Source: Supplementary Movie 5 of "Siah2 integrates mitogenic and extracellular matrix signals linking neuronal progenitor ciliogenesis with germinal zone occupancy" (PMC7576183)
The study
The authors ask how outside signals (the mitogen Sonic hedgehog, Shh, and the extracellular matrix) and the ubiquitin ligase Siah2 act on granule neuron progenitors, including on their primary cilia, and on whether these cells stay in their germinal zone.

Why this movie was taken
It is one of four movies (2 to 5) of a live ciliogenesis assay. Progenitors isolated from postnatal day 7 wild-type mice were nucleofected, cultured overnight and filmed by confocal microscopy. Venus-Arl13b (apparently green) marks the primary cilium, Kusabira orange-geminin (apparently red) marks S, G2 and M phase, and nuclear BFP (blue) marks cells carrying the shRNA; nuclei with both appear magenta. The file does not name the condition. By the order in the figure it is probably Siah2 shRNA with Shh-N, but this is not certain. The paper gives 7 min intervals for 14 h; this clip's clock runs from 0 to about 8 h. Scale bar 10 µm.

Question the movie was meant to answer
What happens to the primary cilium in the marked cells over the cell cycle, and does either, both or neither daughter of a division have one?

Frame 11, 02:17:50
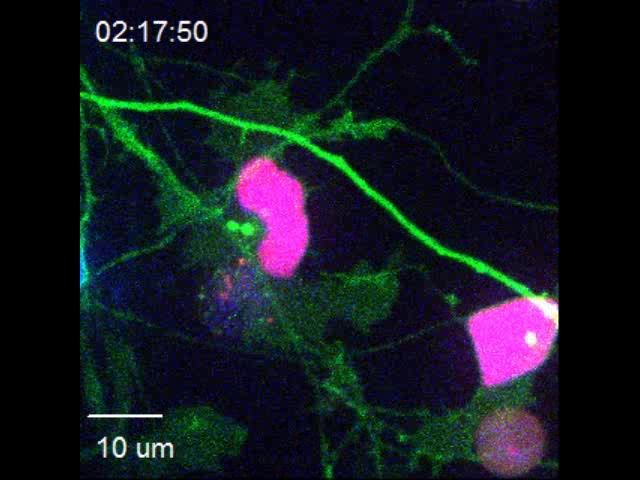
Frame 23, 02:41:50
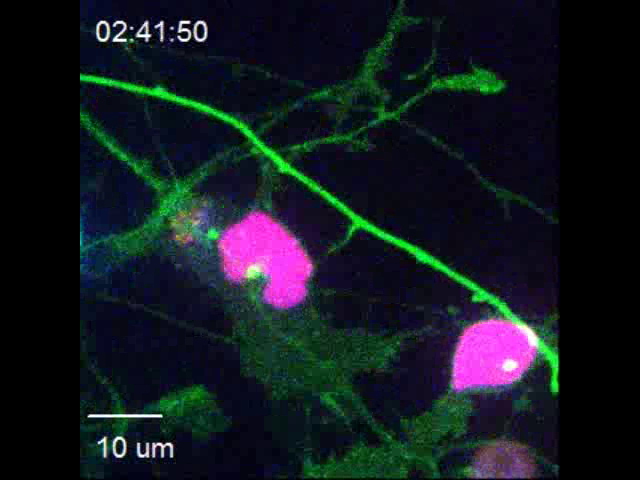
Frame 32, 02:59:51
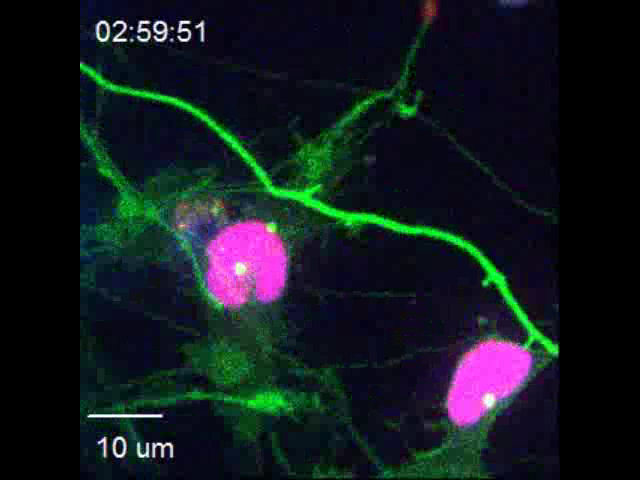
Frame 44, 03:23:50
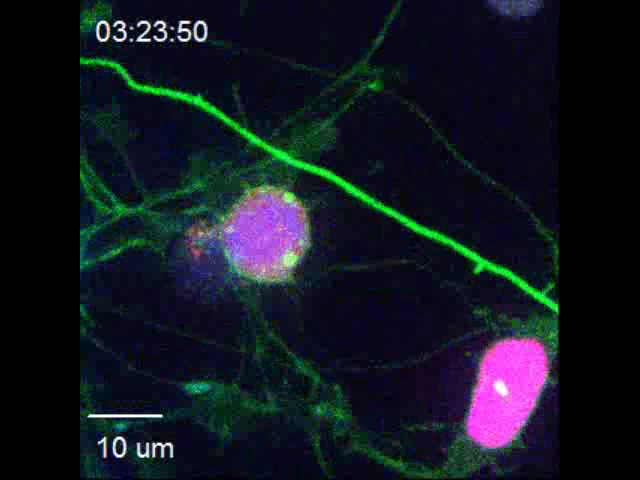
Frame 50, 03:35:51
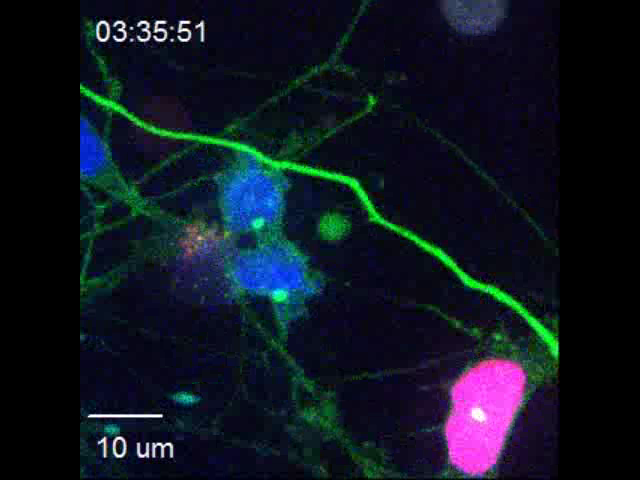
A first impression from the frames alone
Arl13b foci pass through mitosis and are lost in early G1, not before division. Seen: both foci are compact and bright through envelope breakdown (03:05:50), rounding and cleavage (03:29:50). They are still bright at 03:59:51, and distinct foci are gone by 04:23:50, about 50-55 min after division. Established: cilia are usually dismantled before or around mitosis and rebuilt in G1. Inference: ciliary membrane may stay on centrosomes through M phase and be resorbed or shed only after mitotic exit, which would place the loss of the Shh antenna in the newborn cell. Focus change and overexpressed Arl13b are alternatives.

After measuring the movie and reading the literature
Cilium marker survives division, then often disappears
In all 7 divisions examined in four movies of mouse cerebellar progenitors, a bright spot of a cilium-membrane marker was seen during cell division and in a newborn cell, and in 3 of the 7 it clearly disappeared within about 50 minutes without being rebuilt while followed.

What cannot be tested comes first: no centriole or axoneme marker, no z-stacks, no endogenous Arl13b and one movie per presumed condition. The foci's identity, the cause of their loss and any role of Siah2 remain open.

A primary cilium is the antenna through which granule progenitors sense Shh, so it matters when it is lost. The first reader saw Arl13b foci pass through mitosis and vanish in early G1. This is confirmed. In the central progenitor two foci lie side by side in G2, separate, stay visible in the rounded cell and are bright at cleavage, 03:29:50. They are still strong half an hour later. A whole-field detector finds both in 5 of 5 images from 03:47 to 04:11 and no such focus at the daughters at 04:23 and 04:29. Loss falls 42-48 min after the cleavage image. Dim puncta remain near the cells, so a faint remnant is not excluded.

The two foci end differently. B falls from 17.4k to 9.6k in 12 min. A vanishes without steady decline, and in that image a free object of similar signal (19.0k) lies 13 µm away, gone 6 min later. Release is possible, but it is 1 of 7 divisions, one saturated image, and isolated green objects are common in the other movies. Both foci come to flank the lower daughter.

Across Movies 2-5 I examined 7 divisions. A focus was seen at some point in M phase and in a newborn daughter in 7 of 7, with faint or missing images in 3. Two bright foci were clear in 1 of 7. Clear loss within about 50 min without regrowth was seen in 3 of 7; the second division in Movie 5 rests on one negative image near the frame edge. Two count against a general rule: in Movie 3 the remnant regrows into a rod, and in Movie 2 one fades over an hour or more. Two are unresolved.

The best explanation is an inherited ciliary-membrane remnant that is either rebuilt or cleared. Paridaen et al. (2013, not opened) described such a remnant in cortical progenitors. The source paper says cilia persist into early M and are disassembled in late M; an Arl13b focus is visible later than that in its own movies, and the passages read do not report it. The nearest paper opened, PMC11320830, finds no axoneme or membrane at mitotic granule progenitor centrioles in situ and disputes the source paper, so overexpression or culture conditions are serious rivals.

Verdict: real observation, partly supported interpretation, new case of a known kind. New are the live post-division timing in these cultured cells and one possible release.

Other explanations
(1) Venus-Arl13b overexpression, or culture, preserves mitotic foci that cells in situ lose (30-40%; overlaps with the remnant reading). For: EM of P7 cerebellum finds no axonemes or vesicles at mitotic progenitor centrioles (PMC11320830); Arl13b:GFP lengthens glioma cilia (PMC6219037). Against: an ARL13B+ remnant is described in cortical progenitors (Paridaen 2013, known here only through). (2) Focus change or dimming explains the loss (20% for A, 30% for B). For: no z information; dim puncta remain nearby. Against: neurites and nuclei stay sharp, and both bright foci go within 6 min and are absent in the next images. (3) The free object is unrelated debris or another cell's cilium (60%). For: 9-42 isolated single-time-point detections in each other movie, many of them neurite pieces. (4) A is midbody material (10%): it lies between the daughters, but is traced back to a G2 focus. (5) Splice or repeated frames: rejected.

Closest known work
Nearest opened: PMC11320830 (passages): EM of granule progenitors in situ; cilia gone before mitosis, no vesicles on mitotic centrioles; openly disagrees with the source paper and discusses Paridaen 2013 remnants. Same cell type, opposite result, no live timing. Left as new: live timing of Arl13b foci after division in these cultured cells, and one two-focus division. Paridaen et al. 2013, Cell (not opened; described in PMC11320830 and PMC6251972): ARL13B+ membrane remnant goes with the mother centriole and its inheritor reciliates faster. Same kind of remnant, usually one daughter; differs in loss in G1. PMC6251972 (opened, passages): Arl13b-Fucci; cilia lost shortly before mitosis. PMC6699714 (opened, passages): whole-cilium shedding after serum; similar abrupt loss, different stage. PMC3491994 (opened, passages): one daughter ciliates first. PMC6219037 (opened, passages): Arl13b:GFP glioma cilia form after mitosis; tip excision. PMC7252506 (abstract only): chick neurons retain an Arl13b+ particle that later elongates.

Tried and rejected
Spliced or repeated frames. First spot detector swamped by the bright axon. Near-nucleus detector missed B at 03:53-04:05 and the second-division focus in several images, so its negative was not relied on; replaced by a check, which passes the positive control for A and B (5 of 5 images) and the second division (6 of 6 images, 04:59-05:29). Integration of A in frames 40-46 failed because of misplaced seeds; presence there rests on viewing. The free-object count gave no usable chance rate, because it also picks up neurite pieces. Searches for the full Paridaen and Ho 2020 papers did not return them. A Siah2 effect was rejected as untestable: one movie per condition, and the condition is not named in the file.

